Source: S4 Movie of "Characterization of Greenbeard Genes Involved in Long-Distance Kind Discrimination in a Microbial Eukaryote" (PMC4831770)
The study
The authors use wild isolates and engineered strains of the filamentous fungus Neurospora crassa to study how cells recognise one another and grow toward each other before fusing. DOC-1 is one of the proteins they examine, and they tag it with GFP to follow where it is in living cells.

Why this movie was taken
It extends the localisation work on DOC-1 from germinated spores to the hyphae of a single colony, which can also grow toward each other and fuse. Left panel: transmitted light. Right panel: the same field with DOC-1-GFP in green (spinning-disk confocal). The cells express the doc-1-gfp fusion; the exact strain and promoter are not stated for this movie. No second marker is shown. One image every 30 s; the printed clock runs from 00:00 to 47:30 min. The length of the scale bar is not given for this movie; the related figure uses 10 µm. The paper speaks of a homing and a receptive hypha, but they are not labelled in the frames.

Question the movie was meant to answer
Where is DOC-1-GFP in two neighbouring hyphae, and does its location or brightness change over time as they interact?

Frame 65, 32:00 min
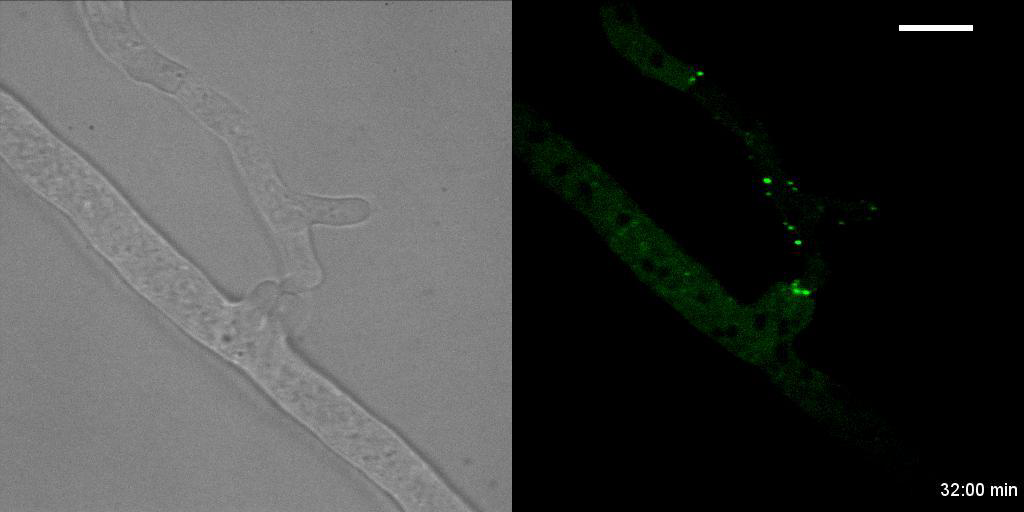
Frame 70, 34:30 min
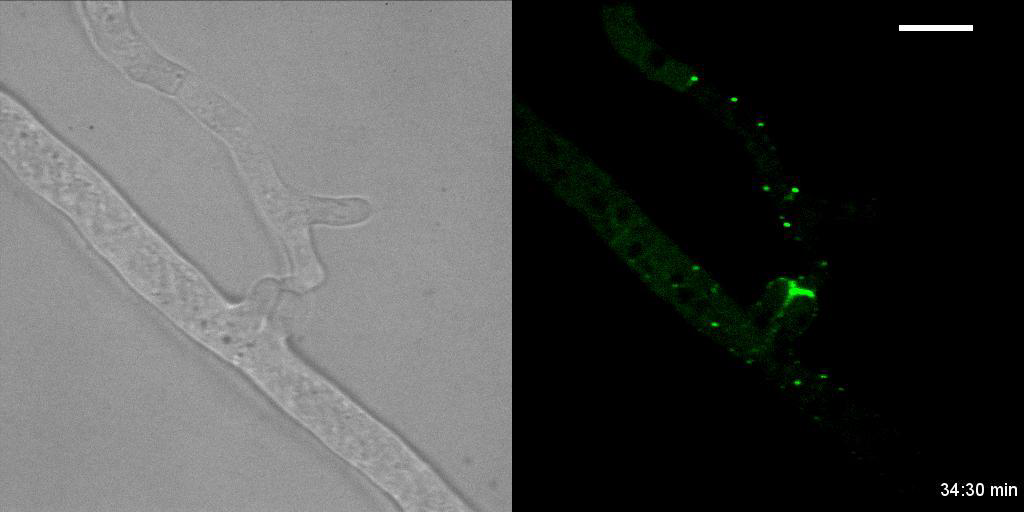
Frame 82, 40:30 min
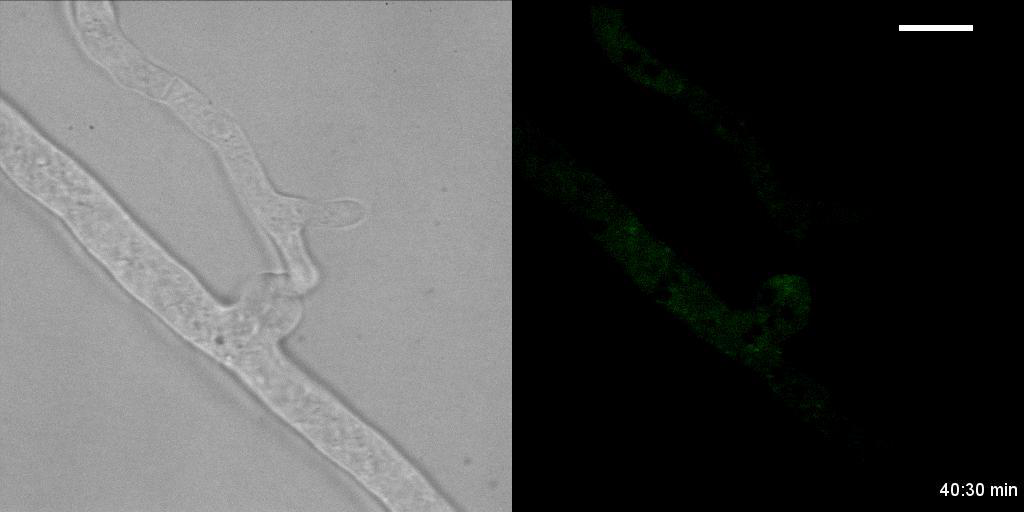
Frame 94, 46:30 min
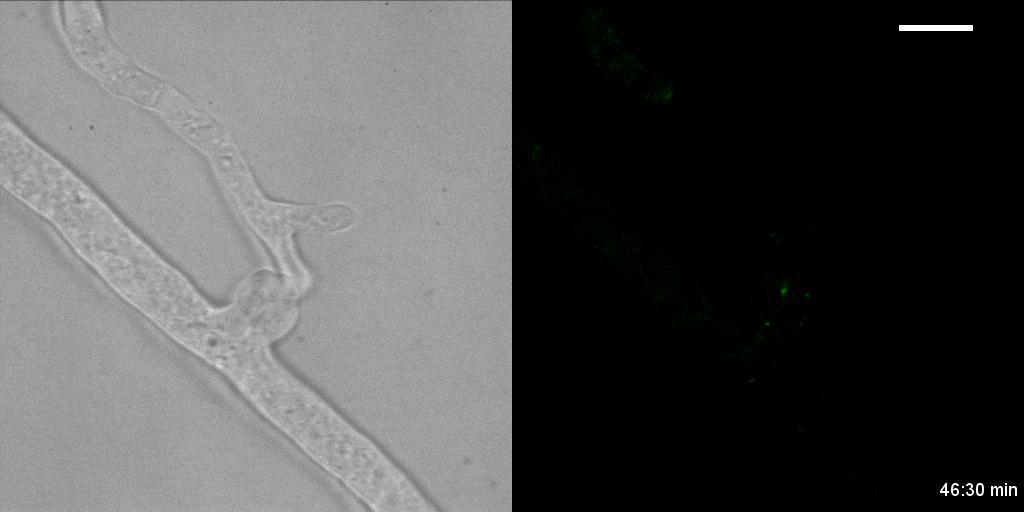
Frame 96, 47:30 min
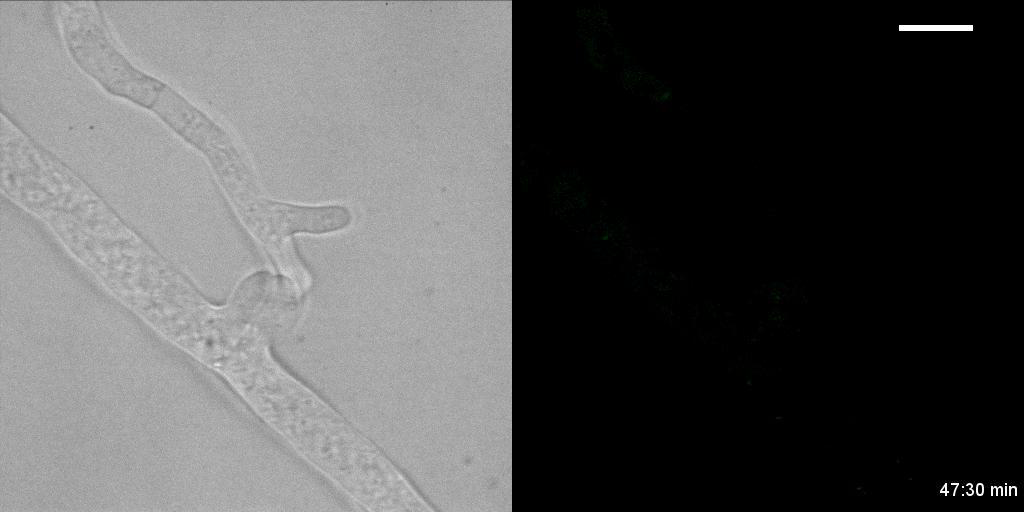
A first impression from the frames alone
A new transverse DOC-1 line appears during the interaction, and the stretch behind it leaves the oscillation. Seen: in rounds one to three (06:30, 17:30-19:00, 28:30-29:30) puncta form on both sides of this place. A faint line appears there about 31:00-32:00. In round four (35:00-39:00) puncta stop at it, including bright elongated clusters just on its lobe side at 36:30, while the rear stays diffuse. The line is still visible at 42:00-43:00, when nearby cytoplasm holds only diffuse DOC-1, so it does not switch off as DOC-1 at the old septum did. Inference: a septum formed during the interaction and isolates a smaller signalling compartment. Whether the interaction triggered septation or merely coincided with it is unknown.

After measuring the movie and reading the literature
A new cross-line cuts the signalling zone short
While two fungal filaments signal to each other before fusing, a new cross-line, probably a cell partition, appears in the wider filament, and in the one signalling round that follows, the part behind it no longer joins in.

Before two Neurospora hyphae fuse, signalling proteins of the MAK-2 complex gather at one partner and then the other, about every nine minutes. DOC-1 follows this rhythm. In each round it leaves the general cytoplasm and collects at the contact site and in bright spots along the hypha. The first reader noticed that in round four the spots in the wide hypha stop at a cross-line that had not been there before.

The limits come first. This is one event, with one round after it. No wall dye or photobleaching is available, and bright field does not show a convincing wall.

The observation holds. A line appears at one fixed place from about frames 62-64 and stands well above other positions afterwards. Behind it, spots formed in three of three rounds before and in none of one after, while the front kept seven per frame. The diffuse pool agrees: in round four it falls 40% in front and only 13% behind. The cytoplasm behind did not give up its DOC-1, so spots hidden in another focal plane are unlikely.

A further test asked whether nuclei, seen as dark holes, ever lie across the site. Up to frame 61 they do so exactly as often as chance predicts, 26 of 408. From frame 62 on, none of 212 does, and no other position tested stays empty nearly as long. This argues against an older, unlabelled septum and for a partition completed at about 30-31 minutes. The bright line could hide part of a hole, so the zero is not absolute. In the narrow hypha, an older septum bounds the spots in the same way, 3 behind against 230 in front.

Two findings weigh against a simple story. A gradual brightness difference existed here from the start, so it cannot be used as proof of blocked exchange. And in a related study, oscillation of HAM-5 passed through about six compartments, though septa could restrict it, so septa do not always insulate.

The paper partly covers this: it reports DOC-1 at septa and a septum limiting the homing hypha, and plots only the tips. What is left as new is a before-and-after in the same cytoplasm as the boundary appears. Published timings, about 12 minutes for septum building in growing hyphae, would let building start after the dialogue began, but do not show that the dialogue caused it. The other movies opened are germlings and cannot test it.

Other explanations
1. An older unlabelled septum that gains DOC-1 and closes its pore (about 8%). For: a 1.3-fold brightness difference existed from the start, and bright field barely resolves even the later line. Against: nuclei were centred on the site in 26 of 408 detections before frame 62, just what even spread predicts; no sharp edge at 135 px earlier.
2. Rear puncta moved out of focus (under 3%). Against: rear nuclei and cytoplasm stay sharp; the rear diffuse pool hardly depletes.
3. Bleaching or dimming (under 2%). Against: 7.0 front puncta per frame in round four against 7.4 in round three; the dimming at frame 82 comes after round four.
4. The cycling zone shrinks by itself and the line coincides (about 5%). For: only one round follows the line, so timing alone cannot exclude it. Against: the cut is at the line, and distal puncta persist, 75 in round four against 76 in round three.

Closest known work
Nearest: PMC4238974 (opened, passages read). HAM-5-GFP, in the same MAK-2 complex, marks septa; its puncta oscillate together over about six septated compartments and can be 'restricted by septa'. Same: septa bound the oscillating domain. Left as new: the before/after at one site as the boundary appears mid-interaction. Its six-compartment result also shows that septa do not always block, which counts against any general claim here.
PMC4831770 (source, opened): a septum limits DOC-1 in the homing hypha.
PMC13075794 (opened): EOP-1 at septa during and after formation; no domain change in the passages read.
PMC4011870 (opened): N. crassa septation, about 7 min of ring assembly and 5.5 min of ingrowth; no fusion signalling.
PMC10522335 (title and abstract opening only): synchronised oscillation before hyphal fusion.
The searches made returned no report of this event; they cover open PubMed Central only.

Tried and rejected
Bright-field wall: marginal, not claimed. Lasting diffuse step as proof of blocked exchange: rejected, because a gradual difference predates the line and the larger late ratio follows the dimming at frame 82. Nuclear tracking: first script found no nuclei and its zero crossings mean nothing; second crashed; hole counting worked and was checked at three thresholds and 17 other positions. Focus, bleaching and threshold choice rejected as causes. No duplicated frames, few saturated pixels.

